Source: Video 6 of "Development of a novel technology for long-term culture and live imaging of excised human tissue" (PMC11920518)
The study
The authors keep pieces of excised human abdominal skin in culture by infusing medium through microneedles inserted from the epidermal side, and film the living, unfixed tissue by confocal microscopy using fluorescent probes and tissue autofluorescence.

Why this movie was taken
It is part of the imaging of the epidermal–dermal junction, here with a probe for reactive oxygen species (ROS). No drug or stimulus is described. Two panels show the same field. Left, merged image: blue, nuclei (NucBlue); red, cell membrane (CellMask); green, ROS (CM-H2-DCFDA) plus autofluorescence of elastin fibres (high intensity) and collagen fibres (low intensity), so green alone does not mean ROS. Right, image processed to highlight ROS: a thermoscale colour shows ROS levels in epidermal cells, and white shows structures in the skin. The clock at upper left is hh:mm, from 00:00 to 01:57; the exact frame interval is not stated. Scale bar 30 µm.

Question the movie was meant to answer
How is the ROS signal distributed among the cells of the epidermis and dermis, and does it change over time?

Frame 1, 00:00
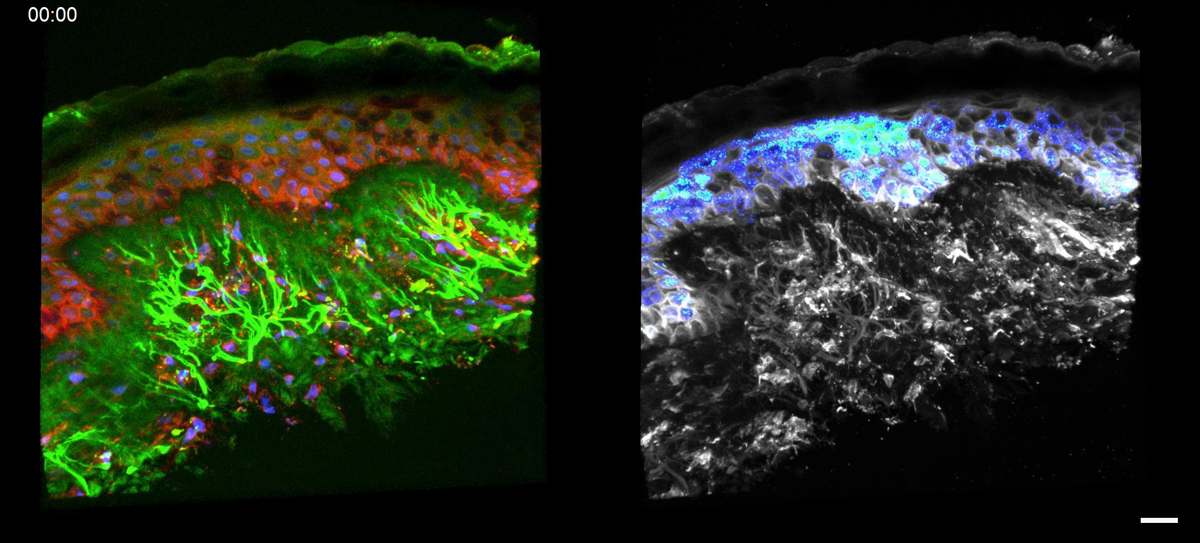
This is living human skin in section, its stratified epidermis resting on dermis. In normal skin, basal keratinocytes divide at the junction and their daughters move outward, flatten and cornify. Here packed, nucleated keratinocytes lie beneath a nearly nucleus-free cornified layer and dip into the dermis as rete ridges. Between the ridges, elastin fibres branch up through collagen into the papillae, with scattered dermal cells among them.

Respiring mitochondria and NADPH oxidases make ROS, which antioxidants such as glutathione keep in check. Cellular esterases trap CM-H2-DCFDA inside cells, where oxidation makes it fluoresce. Because that step is essentially irreversible, the signal reflects accumulated oxidation as well as probe loading, and the movie asks which cells oxidise it and whether that changes.

Already at the start, keratinocytes differ from their neighbours: signal is strongest in a cluster of upper, suprabasal cells and also high in some cells deep in a rete ridge. A few cells in between are weaker, about a third to a half of the brightest; the ROS map shows them as unlit because it drops signal below a cutoff. They may have lower ROS, poorer probe uptake or less esterase activity. With no stimulus described, this is probably baseline metabolism plus stress from excision and culture, or light. Dermal ROS cannot be judged here, because elastin and collagen autofluorescence share the probe's channel and the scale maps only epidermal cells.

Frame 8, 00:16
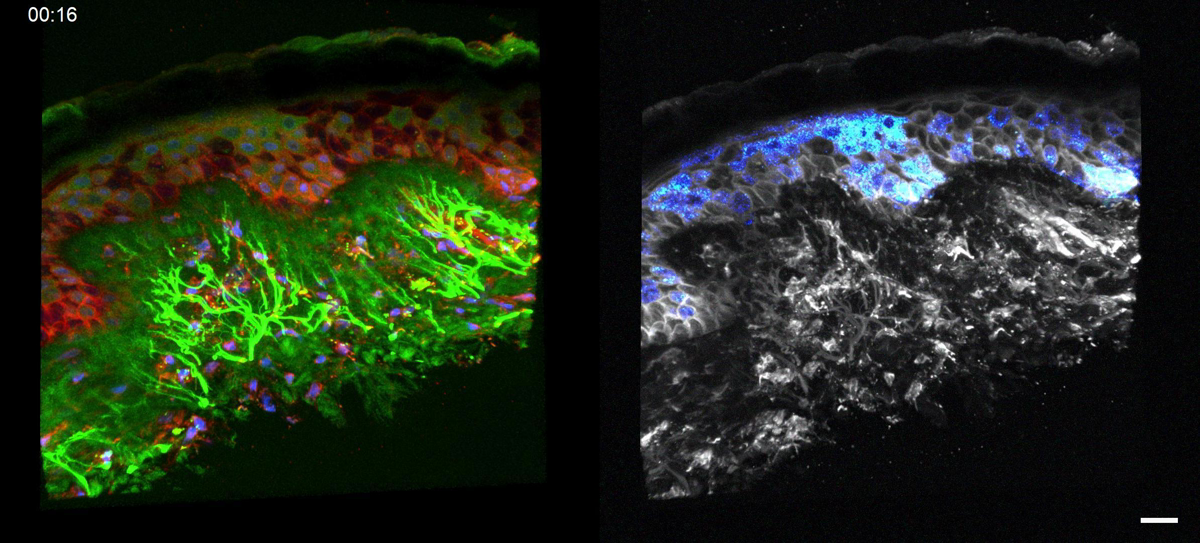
The keratinocytes diverge over these 16 minutes: many lose probe signal while neighbours keep most of theirs. The loss has begun by 00:07, eases slightly at 00:12 and is further on by 00:16. The right-edge cluster does not change, and the central rete ridge and the suprabasal cells above it lose only about 13%. The left rete ridge loses over 40%, and weak cells scattered through the upper layers and over the papilla lose around 60% or more. Cells that dim keep their places and membrane outlines, so they have not been shed.

Because oxidised probe does not readily revert, a fall need not mean that ROS fell. Membrane and nuclear labels dim as well, so part of the loss is probably optical, as the epidermis shifts in depth or bleaches. Yet the weakest cells lose far more probe than membrane label, while an angular suprabasal cell beside them keeps most of its probe. Poor dye retention is a likely extra cause: the chloromethyl form of the probe leaks less than others, but loss from cultured epithelial cells is still large enough to count (PMC7583761). Elastin, in the same channel, looks little changed, and the dermal network shows no clear response.

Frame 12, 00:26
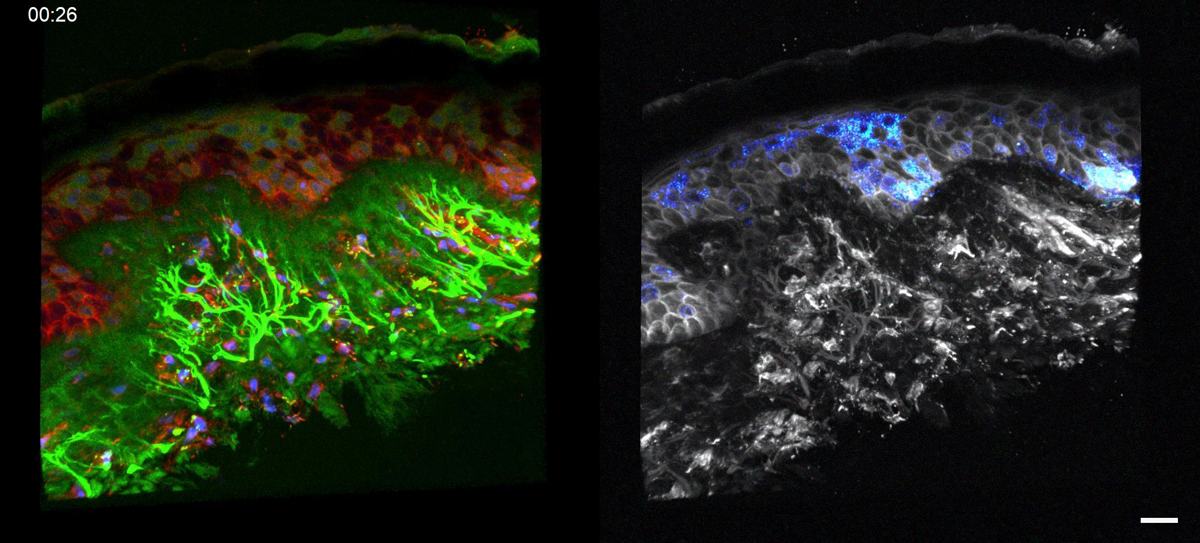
Keratinocytes across most of the epidermis lose probe signal together, and most of the loss comes in one step. It changes little up to 00:24, then by 00:26 falls about 15% in the central rete ridge and suprabasal cluster and about 30% over the papilla and in the left rete ridge. The right-edge cluster loses only about 4%. The ranking of cells survives, so differences in oxidation or dye retention persist.

The epidermal membrane label falls 5 to 18% and most keratinocyte nuclei also dim in the same step, and the dead cornified layer fades too, while elastin stays bright. Clearing ROS would not dim a membrane or DNA stain, so the living epidermis has probably shifted relative to the optical section. At the same moment, loose fibres and a granular cluster at the cut dermal edge come more strongly into view, which also points to tissue movement. Against this shared loss, the weakest cells continue to lose more probe than membrane label, so selective dye loss may run alongside it. Keratinocytes, nuclei and dermal cells keep their arrangement, with no visible sign of mass cell death.

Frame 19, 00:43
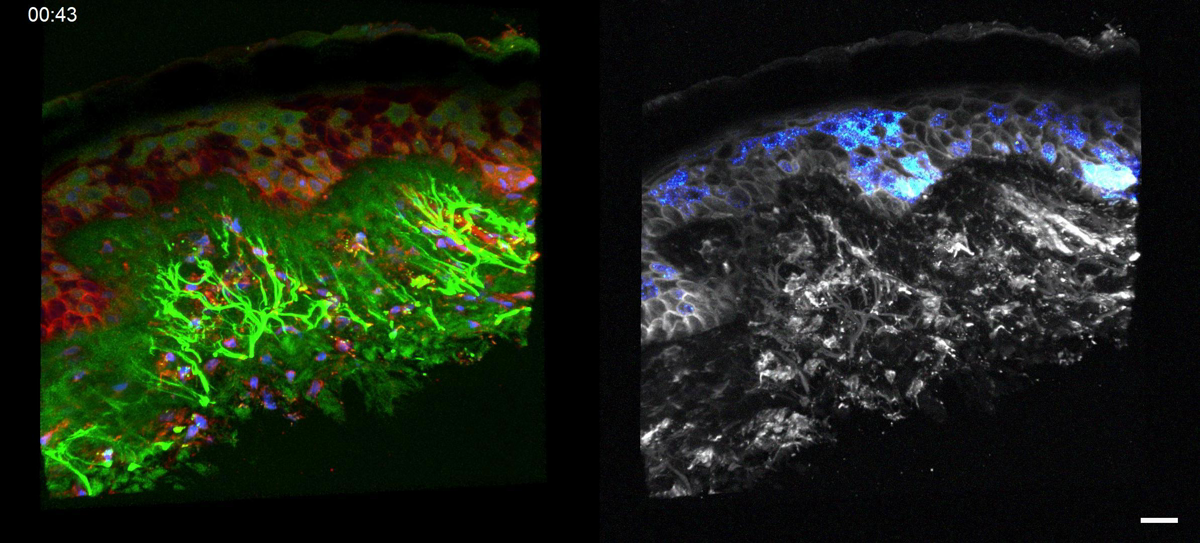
The same keratinocytes that stood out earlier regain probe signal, so they still hold dye. The signal sags slightly to a low at 00:31 to 00:33, returns in one step at 00:36 and then holds. The central rete ridge and right-edge cluster end modestly above 00:26, and the suprabasal cells beside them are about level with it. Several cells between them stay dark, so the differences between cells persist.

Bleached or leaked dye would not come back, so the recovered part of the earlier fall was not lost dye. Fresh oxidation of remaining probe is an unlikely cause of the rise, because keratinocyte nuclei brighten in the same step, many by 25% or more, and membrane label rises by up to a fifth. All three labels returning together in distant cells fits the epidermis moving back toward the optical section. The loose fibres and granular cluster at the cut dermal edge fade at 00:31 and partly return by 00:43, so this edge also moves in depth. The cornified layer does not brighten with the keratinocytes, so a simple overall gain in brightness is unlikely. Cells and elastin keep their arrangement, so the epidermis shows no structural damage.

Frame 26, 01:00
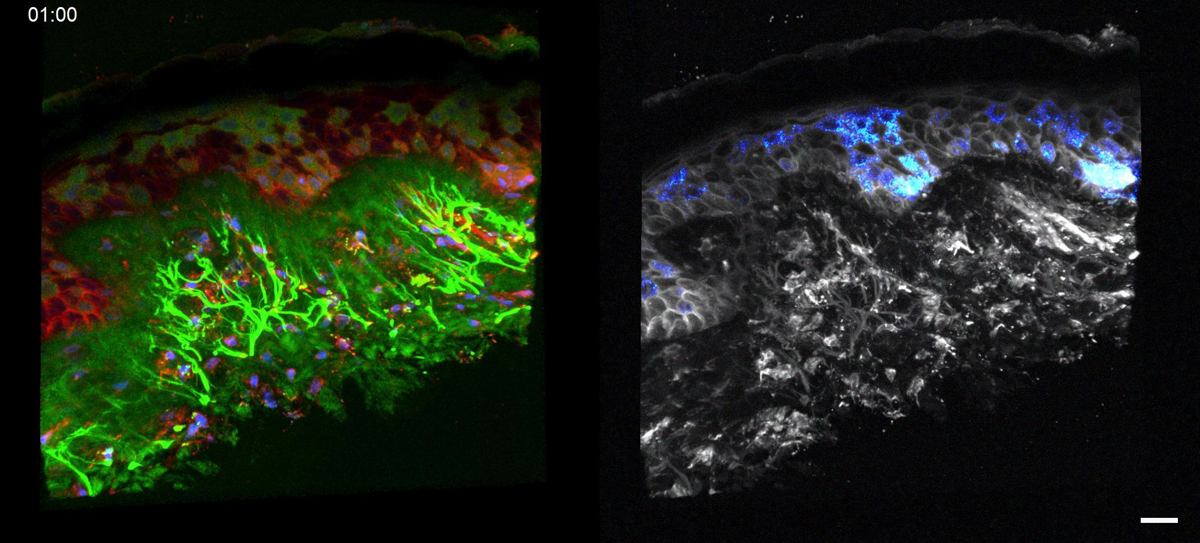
The keratinocytes go through a second shared dip and recovery, with no lasting change in which cells carry probe signal. Signal holds to 00:45, falls by 00:48, is lowest around 00:52 to 00:55, then returns by 00:57 to slightly below its 00:43 level, with the upper cells left of the central ridge recovering less than the ridge itself. The central rete ridge, the suprabasal cells above it and the right-edge cluster again stay highest.

A fall and return within minutes, in step across distant cells, is hard to explain by ROS when oxidised probe does not readily revert. Membrane label falls and recovers with it, by about a tenth in the central ridge, and most keratinocyte nuclei do the same, so a small shift of the epidermis in depth again fits best. The loose tissue at the cut dermal edge, faded since 00:31, returns at 00:48 and recedes by 00:52, so it had not detached. The lasting differences between cells are the sturdier finding. The speckled look of the suprabasal signal is mostly a product of the map's cutoff, since the probe itself fills these cells fairly evenly and gives no evidence for particular organelles. Dermal cells and fibres show no clear response.

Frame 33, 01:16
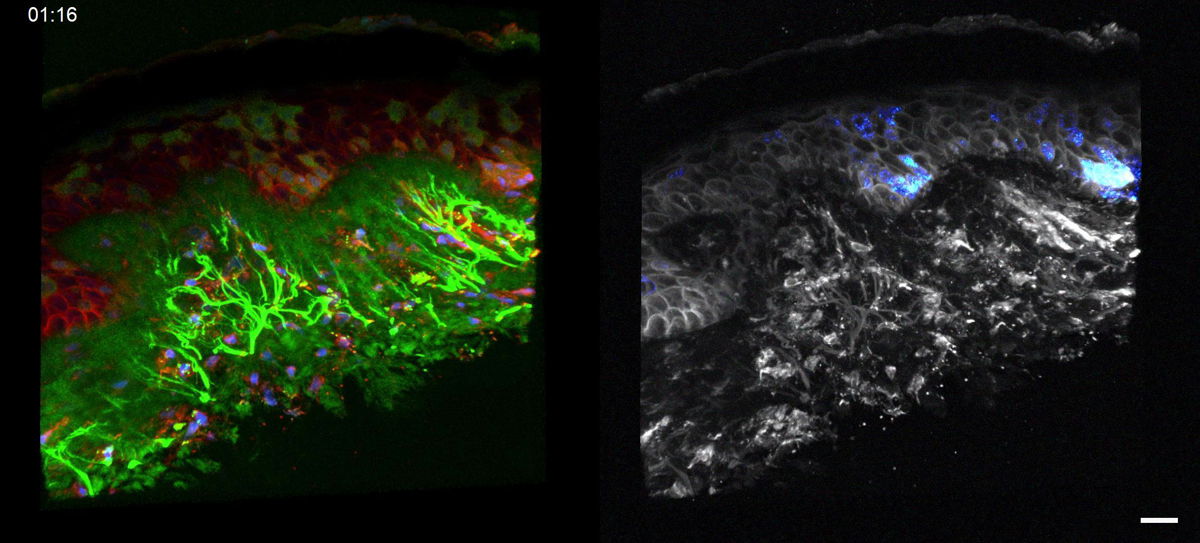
The keratinocytes do not appear to change their ROS in step here; the living epidermis more likely shifts relative to the optical section. Their probe signal sags slightly to 01:07, recovers by 01:12 to 01:14, then drops in one step of about five minutes at 01:16. Cells over the papilla and in the left rete ridge lose half or more of what remained, the suprabasal cluster about a quarter and the central ridge about a fifth, while the right-edge cluster loses only about 3%.

In that same step, epidermal membrane label falls 4 to 25% and keratinocyte nuclei also weaken. In the dermis, a branched, cell-like structure beneath the right papilla loses its lower branches, and the loose tissue at the cut edge, in view at 01:12, fades again. Clearing ROS would do none of this, and nothing suggests sudden cell death. Elastin stays bright and collagen autofluorescence changes less than the epidermis, so loss of illumination alone is unlikely; the tissue has probably moved or tilted in depth, perhaps as it relaxes. The drop resembles the one at 00:26, which probably shares this cause. The cell-to-cell ranking still holds, but the movie shows no convincing change in ROS over this interval.

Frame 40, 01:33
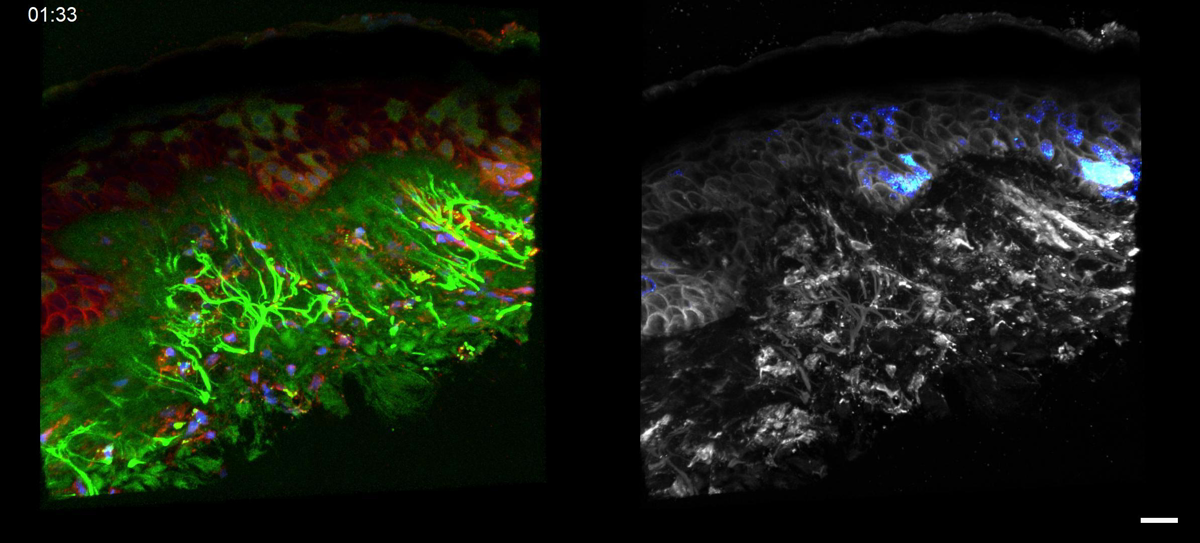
The keratinocytes keep the same uneven pattern of probe signal, with no lasting change in ROS. The core of the central rete ridge, the right-edge cluster and some suprabasal cells end close to their 01:16 levels, and the left epidermis ends almost dark. In between, signal returns to many cells at 01:24, including the upper layers and left ridge, and is lost again by 01:28. Some cells that dimmed at 01:16 therefore still held dye.

Such a brief, shared rise is unlikely to be an oxidative burst, because oxidised probe does not readily revert. Membrane label and most keratinocyte nuclei rise and fall with it, and the branched dermal structure beneath the right papilla regains its lower branches at 01:24 and loses them by 01:28. The tissue most likely moved back into the section for a few minutes and then out again.

At the cut dermal edge, the loose fibres and granular, cell-like cluster seen at 01:12 come back at 01:24 and then remain. They were present before and moved out of view at 01:16, so this unsupported edge shifts in depth, not quite in step with the epidermis. The main elastin network holds its arrangement.

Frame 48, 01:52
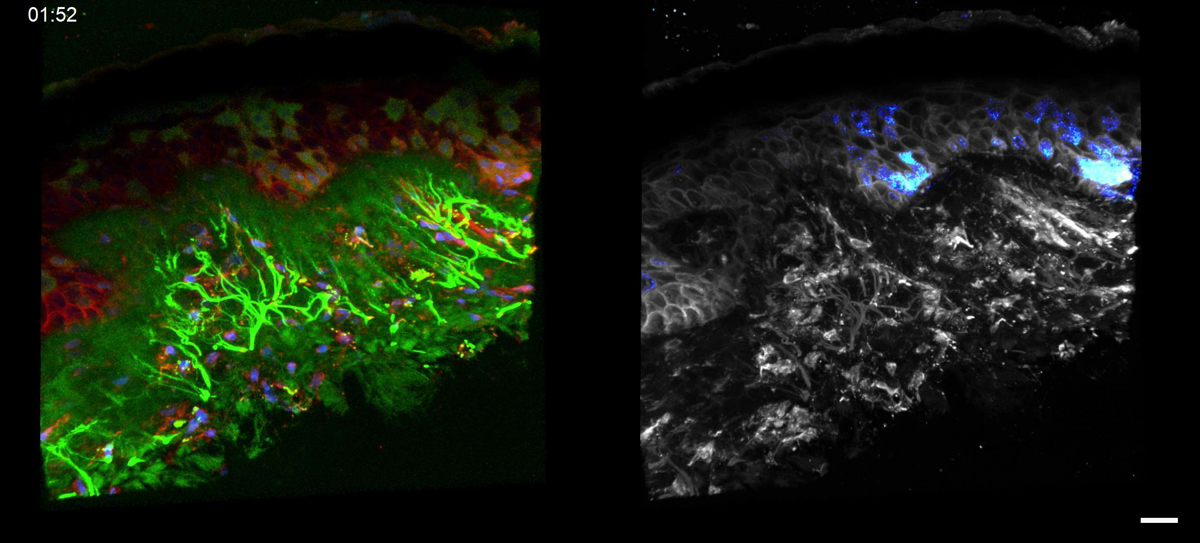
The keratinocytes hold the same uneven pattern, with no clear change in ROS. Probe signal is lowest at 01:38 to 01:40, rises from 01:43 to 01:50, most clearly in the suprabasal cells, the central rete ridge and the left-side remnants, and eases again by 01:52. It ends only a little above 01:33, within the swings already seen. Membrane outlines stay intact, and most of the left epidermis remains dark.

Beneath the right papilla, the branched, cell-like dermal structure regains its lower branches at 01:43, in the same step as the rise, and keratinocyte nuclei and membranes brighten slightly too. The rise therefore looks like another small movement in depth, not fresh oxidation or a dermal response.

The strong clusters do not spread the signal progressively to their dark neighbours. The probe's chloromethyl group is known to reduce leakage, but in cultured epithelial cells the remaining leak still matters (PMC7583761). The lasting contrast may therefore reflect differences in loading and dye retention as well as ROS production.

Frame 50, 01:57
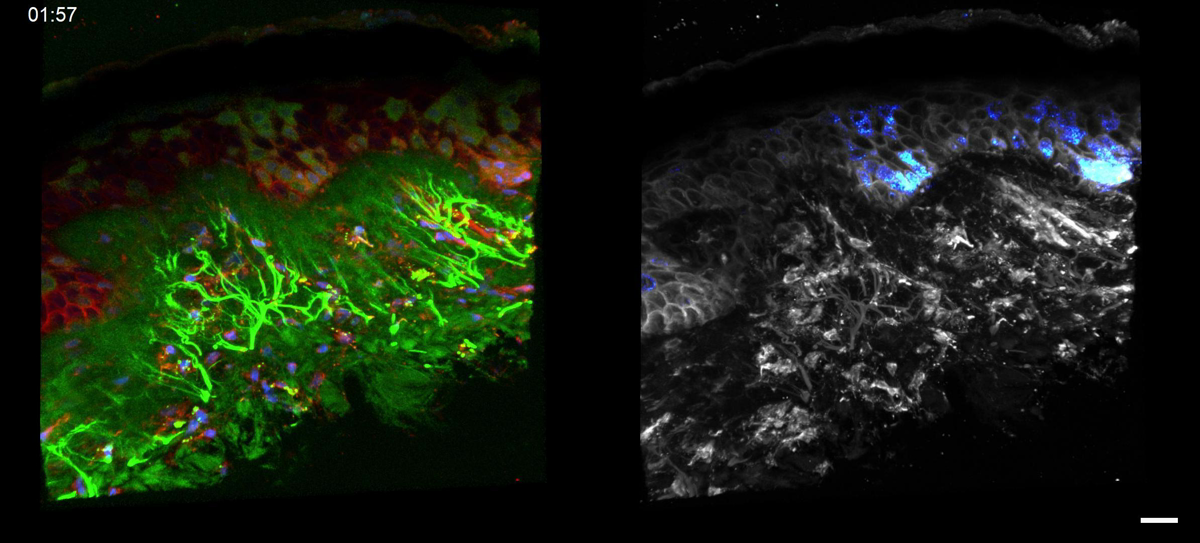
The keratinocytes end with the same uneven probe signal and no clear change in ROS. From 01:52 to 01:57 the central rete ridge, the suprabasal cluster and the right-edge cluster stay within about 5% of their levels. At the cut dermal edge, the loose collagen-like fibres spread further into view by 01:57, so this unsupported tissue is still moving, while the elastin network and dermal nuclei keep their arrangement.

The whole tissue has also crept slowly toward the skin surface, about 11 to 13 µm over the two hours in the left and central epidermis but only about 6 µm at the right-edge cluster and 7 µm deep in the dermis. The piece is therefore slowly shifting and deforming, perhaps as it swells or relaxes in culture.

Over nearly two hours, then, the lasting result is difference between cells: the same few clusters oxidise or retain the most probe, and their dark neighbours never catch up. The tissue's drift through the section can explain most shared rises and falls, so a slow change in ROS could be hidden beneath them. The epidermis shows no spreading oxidative burst or visible mass cell death, and dermal ROS remains unresolved.

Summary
Living epidermis renews from basal keratinocytes at the dermal junction, while dermal collagen and elastin support it. Metabolism makes ROS, antioxidants restrain them, and oxidation of esterase-trapped probe leaves a signal that also depends on loading and retention. At 00:00 nearly all keratinocytes carry some signal, strongest in upper suprabasal cells and the central rete ridge. Signal thins patchily by 00:16, drops at 00:26 and 01:16, and partly recovers at 00:36, 00:57, 01:12, 01:24 and 01:43. By 01:33 it is concentrated in the central ridge, the right-edge cluster and scattered suprabasal cells, and stays so to 01:57. Many upper cells left of the ridge that began bright end dark, whereas the right-edge cluster stays within about a tenth of its starting level. Membrane and nuclear labels rise and fall with the probe, and dermal detail and loose edge tissue move in and out of view, so tissue movement in depth probably explains most shared swings. The tissue also creeps up to about 13 µm toward the surface. Selective dye loss and bleaching may add to the lasting decline. Elastin largely keeps its arrangement, and no mass cell death is visible.

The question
The movie answers partly. Within the epidermis, probe signal is clearly uneven: it is widespread at 00:00, and by 00:26 strong cells sit beside nearly dark ones, at basal and suprabasal levels alike, to the end. The ROS map exaggerates the contrast, because it hides signal below a cutoff. The signal changes over time, shrinking to fewer cells overall while the right-edge cluster holds. Whether ROS itself changes is not settled, because oxidised probe does not readily revert and drift, dye retention and bleaching remain possible. Dermal ROS is not answered: elastin and collagen autofluorescence share the probe's channel, and the thermoscale covers only epidermal cells. The dermis shows no clear response.

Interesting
First, the right-edge cluster keeps its probe while most keratinocytes lose theirs. It also keeps most of its membrane and nuclear label and moves least, so it may simply stay in the section; better dye retention or continued oxidation is possible. I am confident of the contrast, unsure of the cause. Repeated z-stacks with a ratiometric redox sensor, an antioxidant and a viability dye could separate these.

Second, some suprabasal cells that keep signal look angular or star-shaped among rounder, dark neighbours, one about 25 µm across and visible from 00:07 to the end. They could be keratinocytes indented by their neighbours or, less likely, Langerhans cells, which are dendritic immune cells of the epidermis. Confidence is low; langerin and keratin staining of the same field would tell.

Third, some cells lose probe far faster than membrane label: beside the star-shaped cell, probe falls about 80% by 00:26 while membrane label falls about a quarter; the star-shaped cell itself loses about 30% of each. This suggests cell-by-cell differences in dye retention, since leakage of this probe from cultured epithelial cells can be appreciable (PMC7583761), though less out-of-focus light could contribute. Confidence is moderate; an already-fluorescent, oxidation-insensitive dye loaded the same way would test it.

